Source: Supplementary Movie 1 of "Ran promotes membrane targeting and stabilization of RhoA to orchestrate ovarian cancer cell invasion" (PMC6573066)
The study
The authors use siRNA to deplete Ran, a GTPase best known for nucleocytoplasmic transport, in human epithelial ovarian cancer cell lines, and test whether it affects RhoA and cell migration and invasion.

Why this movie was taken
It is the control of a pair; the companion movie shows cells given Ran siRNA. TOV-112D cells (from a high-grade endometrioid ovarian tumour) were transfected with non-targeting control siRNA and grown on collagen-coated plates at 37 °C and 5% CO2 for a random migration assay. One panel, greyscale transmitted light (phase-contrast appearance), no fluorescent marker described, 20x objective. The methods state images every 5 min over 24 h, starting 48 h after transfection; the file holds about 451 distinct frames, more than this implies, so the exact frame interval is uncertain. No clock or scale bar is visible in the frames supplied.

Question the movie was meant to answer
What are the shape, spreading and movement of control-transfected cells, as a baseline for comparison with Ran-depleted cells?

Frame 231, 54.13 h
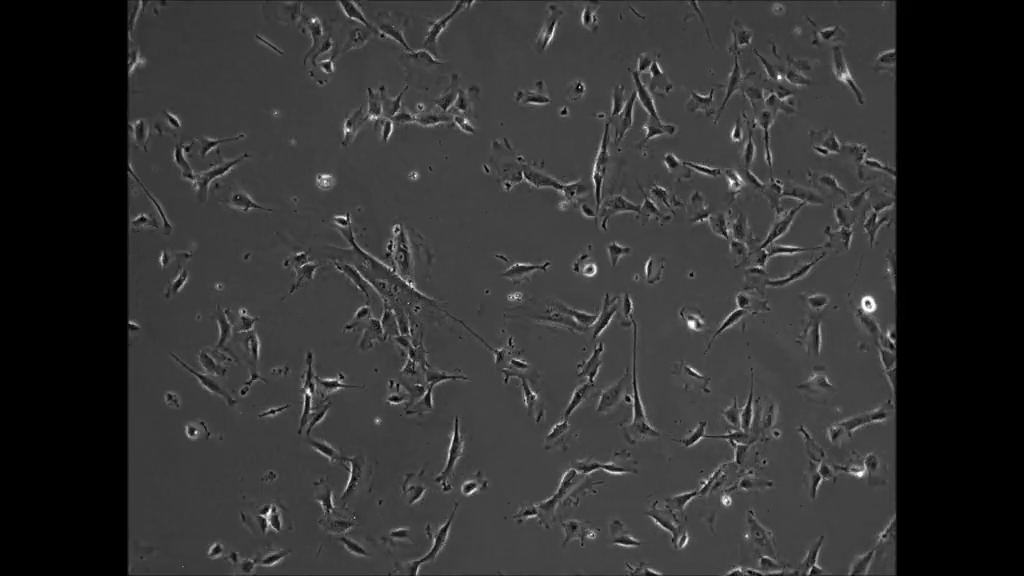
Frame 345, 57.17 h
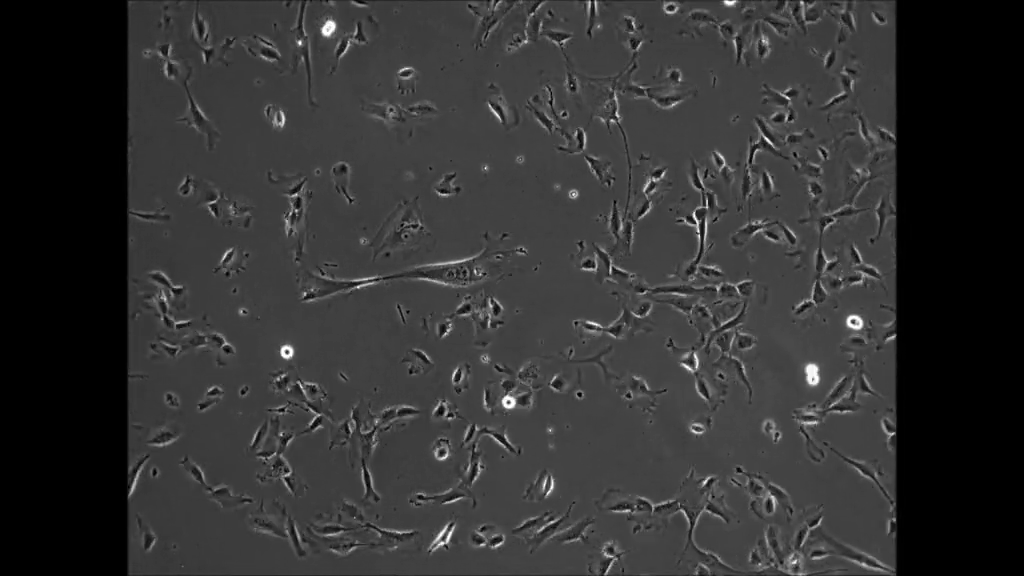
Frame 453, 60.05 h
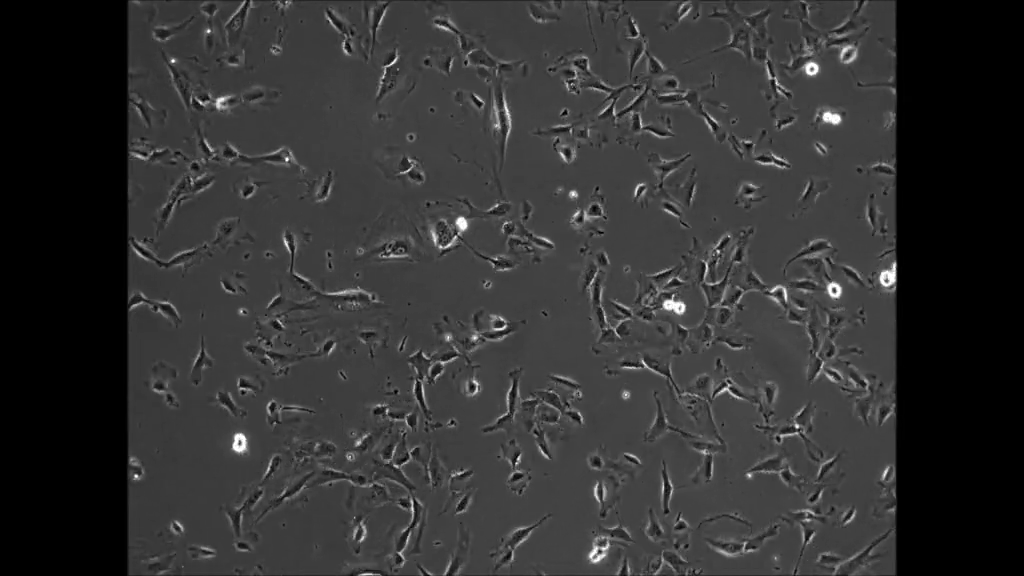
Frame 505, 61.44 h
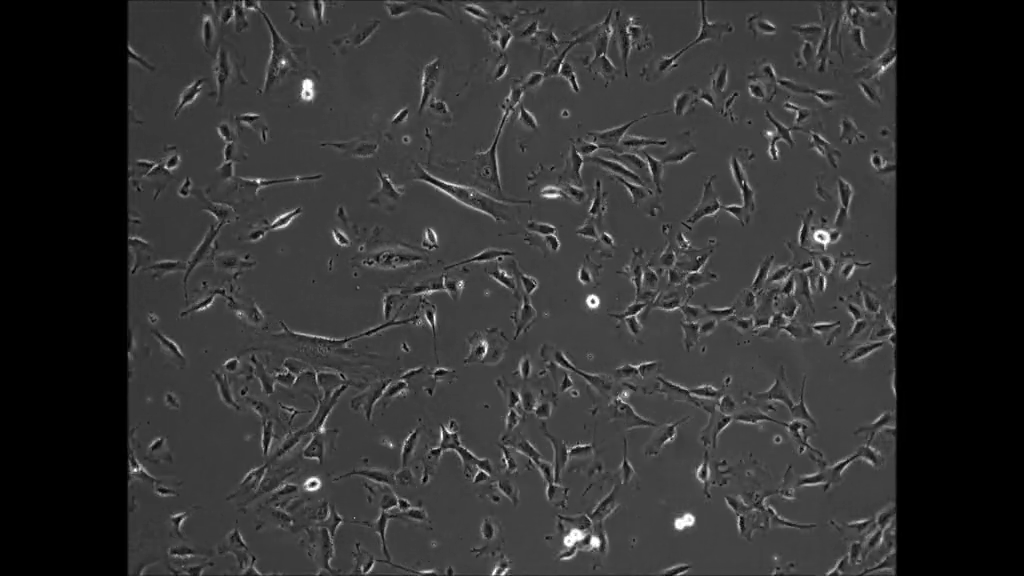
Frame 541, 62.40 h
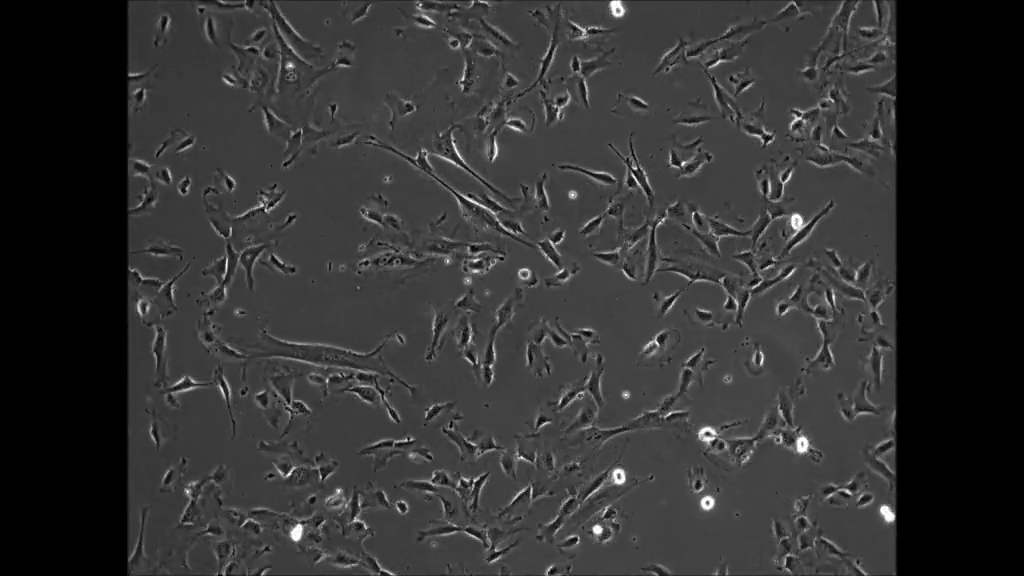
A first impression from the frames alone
The giant cell's tail foot stays spread on collagen and flattens again while the body is round, and the cell later re-spreads along it. Seen: the wide rear foot does not follow the body into rounding. It stays joined by a single thin thread, broadens while the body is still a sphere, and material re-spreads along the same line from about 58.7 h. Known: thin retraction fibres and residual integrin adhesions persist in mitosis and guide re-spreading. Less expected is a whole flat cytoplasmic domain that seems to keep spreading while the body is mitotic-like. Inference: in a very large cell the mitotic rounding signal may not reach a distant, nearly isolated compartment.

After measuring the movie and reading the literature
Dividing cell leaves behind, then reclaims, its foot
When one very large ovarian cancer cell rounded up, apparently to divide, the end of its tail stayed on the dish and flattened, its thread to the body faded almost from view, and body and foot joined up again along the same line as the cell re-spread.

What cannot be tested comes first: there is no marker for DNA, membrane, cytoplasm or Cdk1. Mitosis is inferred from shape, and severing, fusion and signalling cause are untested.

In the control movie one very large TOV-112D cell with a long tail rounds up. Before that, tail and nucleated body are one object. The body is a sphere by frames 377-385, lobed at 387, and by about 447 two giant bodies slide apart. The tail end does not follow the body in. Its bright pixels fall from 588 to 100 between frames 373 and 385 as it flattens beside the still-round body. So the core of the first observation holds, in 1 cell.

Two parts need correcting. The connecting thread is clear only to frame 377, and in single frames it is lost in noise from 381 to 391. When those frames are averaged, faint remnants line up on both sides and only about 3 px stays undetected. That counts against a clean break: a very thin surviving fibre is at least as likely. Second, the large lamella starts only at frames 387-391, when the body leaves the sphere. This weakens the idea that the foot escapes the mitotic state; early flattening could equally follow loss of pull from the body.

The companion Ran-depleted movie gives a partial repeat in 1 normal-sized cell with two feet. One foot turns Y-shaped while the body is round. Both links fall to background, with no line left at the lower one even after averaging 16 frames, and both feet are later recontacted. These feet do not grow. Giant size is therefore not required for stranding, but the broadening is not repeated. In the control, 0 of 24 sampled mitoses and 0 of 8 other bright events had such a foot.

The source paper uses the movies for speed and paths. Supplementary Fig. 1b shows only single 72 h stills, with arrows on tails of Ran-depleted cells; I found no report of stranded feet. The nearest paper I opened shows that retraction fibres guide re-spreading and that breaking them stops daughters re-occupying the footprint. What is left as new is a sheet-like foot that is rejoined after its link fades or disappears. Mechanical stranding and reclaiming is about 60% likely. Membrane label with photobleaching across the thread would decide whether it was ever cut.

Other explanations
1. Thread never broke: retraction fibre plus footprint memory, about 0.25 as a complete account (overlaps the best one). For: the averaged-line test. Against: thin fibres alone do not predict a sheet-like foot that flattens.

2. Mitotic rounding signal fails to reach a distant compartment of a giant cell (first reader), about 0.12. For: flattening precedes loss of roundness by about 5 kept frames. Against: the main lamella starts at f387, when the body leaves the sphere; an ordinary-sized Movie 2 cell also strands feet. Test needed, a Cdk1 reporter, cannot be run.

3. Foot is separate small cells, about 0.1. For: they touch its upper left from f367 and overlap it from f381. Against: rod, thread and body are continuous to f367 and the neighbour stays separate in every kept frame f371-379. A partial contribution is not excluded.

4. Dying cell or shed fragment, <0.03: both parts re-spread and move.

5. Focus or compression artefact: <0.05 for the flattening; compression could hide a very faint thread, so it matters for the gap.

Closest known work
Nearest, opened in passages: PMC7614879. Retraction fibres guide daughters back into the mother's footprint; Ras-driven breakage of fibres prevents re-occupation. Same: thin links, footprint memory, breakage. Left as new: a sheet-like foot remains and is rejoined after its link fades (1 giant cell) or disappears (1 Movie 2 cell).

PMC7619237 (passages opened): elongated endothelial and mesenchymal-like cells keep, and sometimes extend, protrusions in mitosis. Differs: they evade rounding; here the body is fully round.

PMC10104879 (passages opened): mitotic HeLa cells bind matrix but do not spread; makes foot flattening beside a round body worth noting.

PMC4872764 (passages opened): elongated division in 3D; cites 3T3 cells keeping long protrusions with rounded bodies in fibrin. Similar geometry; no stranding in the passages read.

Not opened, abstracts only: PMC9106588, PMC6122981, PMC9957731.

Ten searches found no report of a stranded foot later reclaimed; that is a limited search.

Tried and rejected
- Whole-foot texture area: rejected because small cells enter; replaced by a box below the foot.
- Column-minimum thread measure: ambiguous; replaced by weakest-link, then time averages with a null.
- My earlier claim of a wide seven-frame break: withdrawn. Line already faint but present at f379; averaged gap only about 3 px.
- Recoil as proof of breakage: withdrawn; tip positions are noisy and may reflect contrast.
- A check for a permanent mark under the gap (movie medians) was inconclusive because other cells cross it; shallow dark values of 3-6 levels occur there at other times, so even the faint remnant is not certain to be thread.
- Search for other giant rounding bodies: one track above 433 px; 8 others viewed, none with a foot.
- Movie 2 isolated-round-body search: two candidates only, one the repeat.

